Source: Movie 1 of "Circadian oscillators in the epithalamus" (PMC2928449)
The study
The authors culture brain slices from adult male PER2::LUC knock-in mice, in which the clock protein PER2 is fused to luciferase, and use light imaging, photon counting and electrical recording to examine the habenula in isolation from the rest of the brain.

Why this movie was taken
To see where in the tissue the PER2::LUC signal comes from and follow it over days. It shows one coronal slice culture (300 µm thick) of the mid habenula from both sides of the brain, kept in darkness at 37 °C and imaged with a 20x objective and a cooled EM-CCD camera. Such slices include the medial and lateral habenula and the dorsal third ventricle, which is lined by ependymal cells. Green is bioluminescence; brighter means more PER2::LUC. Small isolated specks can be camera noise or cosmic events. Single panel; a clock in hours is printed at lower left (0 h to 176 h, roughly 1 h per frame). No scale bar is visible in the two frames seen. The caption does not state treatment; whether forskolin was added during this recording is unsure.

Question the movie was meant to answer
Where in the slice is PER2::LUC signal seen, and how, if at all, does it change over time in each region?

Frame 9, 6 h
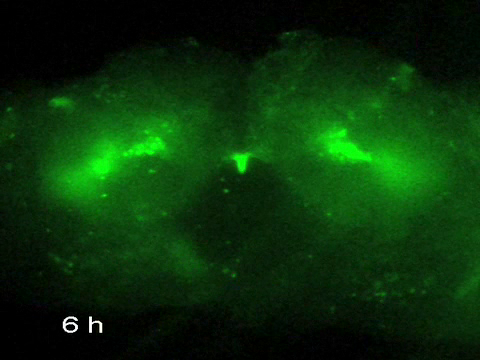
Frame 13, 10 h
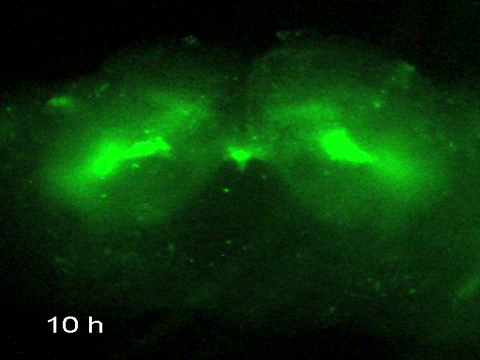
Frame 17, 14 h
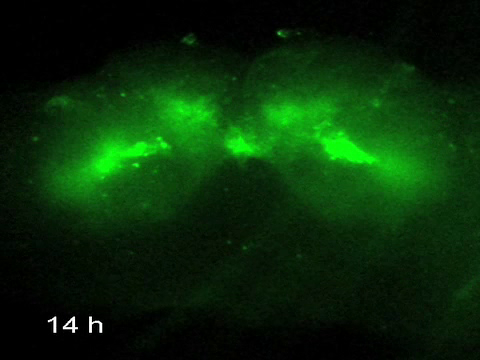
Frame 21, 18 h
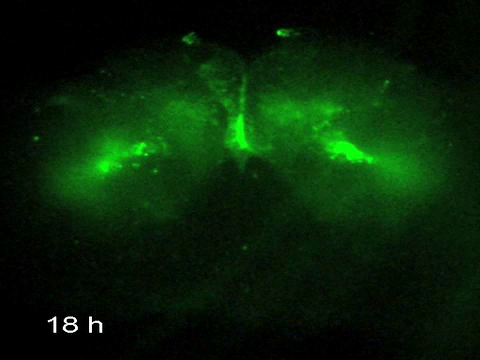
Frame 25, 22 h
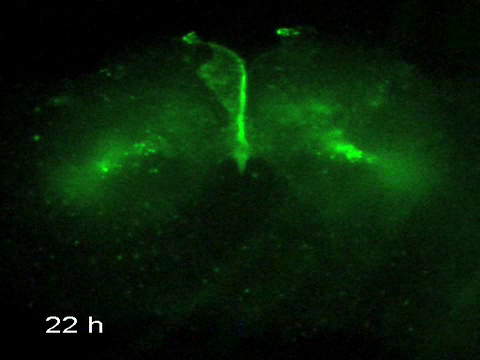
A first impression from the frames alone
PER2 maximum moves up the ventricular lining from ventral to dorsal on successive days. Seen: on day 1 the stem is brightest near 4-6 h, the base near 12 h, the mound near 16 h and the dorsal strip near 22 h. The base-to-strip order returns at about 40 to 46 h, 60 to 72 h and 82 to 94 h. Known: a wave-like spread of PER2::LUC has been reported in third-ventricle ependyma of hypothalamic slices (PMC2745382). Inference: the epithalamic lining has a phase gradient, made either by cell-to-cell coupling or by graded independent phases. It could stagger lining functions along the ventricle. Base saturation limits the timing of early peaks, and the late swing is shallow.

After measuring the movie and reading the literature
Clock protein wave climbs the ventricle lining
In one mouse brain slice, the glow of a clock protein climbed the lining of a fluid-filled ventricle from bottom to top over about 20 hours on the first day, and its middle part again peaked before its top on the next three days; the source paper already mentions these upward waves but does not measure them.

What cannot be tested comes first: there is one slice and one movie, with no cut, no gap-junction blocker and no cell marker. Cause, cell identity and presence in the living animal are open.

The dorsal third ventricle is a slit between the two habenulae, and its lining glows with PER2::LUC. On day 1 the bright spot climbs from the ventral stem to the dorsal strip. After registering frames, the maximum moves dorsally in every 2 h image from 2 to 22 h. Peaks run from 3.9 h in the stem through 8.8 and 13.0 h in the base to 23.5 h at the top, and half-rise and half-fall times agree. At 14 h the middle is bright while the stem has dimmed and the strip is still dark, which scatter between two fixed sources could not give.

The later return is narrower than the title suggests. The base peaks shortly before the strip in 4 of 6 measurable cycles, days 1 to 4, by 4.3 to 5.5 h. Much of the base is clipped, so I repeated the measure in flanking pixels with no clipping: 7.2, 5.8, 5.6 and 6.8 h. Other rows gave 2 to 8 h. On days 5 and 6 the lag is 11 to 17 h, so direction is ambiguous. The complete climb is seen in 1 of 6 cycles. Later on the strip is flat or partly reversed inside, and the lowest rows fall out of order in all six later windows. The same fit is flat in most lateral habenula bins.

A phase gradient in this slice is well supported; its cause is not. A widening lag in two weak cycles leans towards graded, weakly linked clocks, but weakening coupling would look alike. Because the full climb occurs only in the first cycle, slicing may have helped set it.

The source paper already reports 'waves of expression radiating up the ependymal cell layer', citing this movie. Fig. 3A shows base at t28 and strip at t38; the ependymal traces pool the whole layer. All its figures were opened. The same group saw a two-way wave in hypothalamic ependyma a year before.

What is left is measurement: most of a cycle of phase along the lining on day 1, slower spread in the base than in the strip, and an early lag that later widens. Several slices with unclipped data, then a cut or a blocker, would test it. I score it low because the main finding is in print.

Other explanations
1. Fixed sources blurred by scatter. For: base glow reaches the strip, and subtracting flanking tissue moves some day-2 strip peaks by up to 3.3 h. Against: on day 1 rows 148-152 outshine both ends; lags stay positive after subtraction. Under 10% for day 1, about 15% for days 2-4.
2. Clipping, slice shift or focus. For: 34 h jump and defocus make a false dip in stem and base; base core was up to 47% clipped. Against: the climb ends before 34 h; unclipped flanks give 5.6-7.2 h lags on days 1-4. About 3% for day 1. Stem and base timing at 26-36 h should not be trusted.
3. Tissue settling or the lumen changing shape. For: outline grows from stem to mound to strip and the roof brightens over days. Against: the outline stays in register and base-before-strip recurs about daily. About 5%; not directly testable here.
4. Coupling-driven wave. For: gap-junction patterning in choroid plexus. Undecided: no coupling was manipulated. About 25%.
5. Gradient imposed by slicing. For: the complete climb is seen only in the first cycle. Cannot be excluded with one slice; about 40%, compatible with the main reading.

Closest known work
Nearest: PMC2928449 (opened; the source): upward waves in this same lining and movie, in words. Left as new: only the measurements.
PMC2745382 (opened, passages): same group, third-ventricle ependyma of the mediobasal hypothalamus; PER2::LUC 'appeared to travel bi-directionally: down from the top of the third ventricle, and up from the base of the ME in a wave like pattern'. Same reporter and layer; other level, two directions, no lag given in the passages read.
PMC5852131 (opened, passages): choroid plexus with a leading centre, explained by gap-junction coupling; related epithelium, not ventricle wall.
PMC7210107 (opened, passages): wave between hindbrain areas; fourth-ventricle ependyma near antiphase to area postrema, shorter period. Between regions, not along the lining.
PMC8831701 (opened by word search): no match for ependym, wave or ventricle.
PMC10073201 and PMC3162606 (abstracts only): hindbrain phase model; quantified SCN phase wave.

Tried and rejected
Complete stem-to-top wave every day: rejected, 1 of 6 cycles. Free-period fits per row: 19 to nearly 30 h in damped windows, too unstable to claim that base and strip differ in period. My rank correlations of phase with row covered rows 126-166 only, leaving out the disordered lowest rows and the strip, and those rows share light; not used as evidence. Day-7 lag: strip peak not found. Base rows 120-128 gave a less steady early lag (3.8, 2.5, 2.1, 5.8 h), so a constant lag is not claimed. Base flanks below row 160 on day 1 gave compressed half-fall times (11.5-12.1 h), probably base glow. No speed in micrometres is claimed, as the movie has no scale bar.

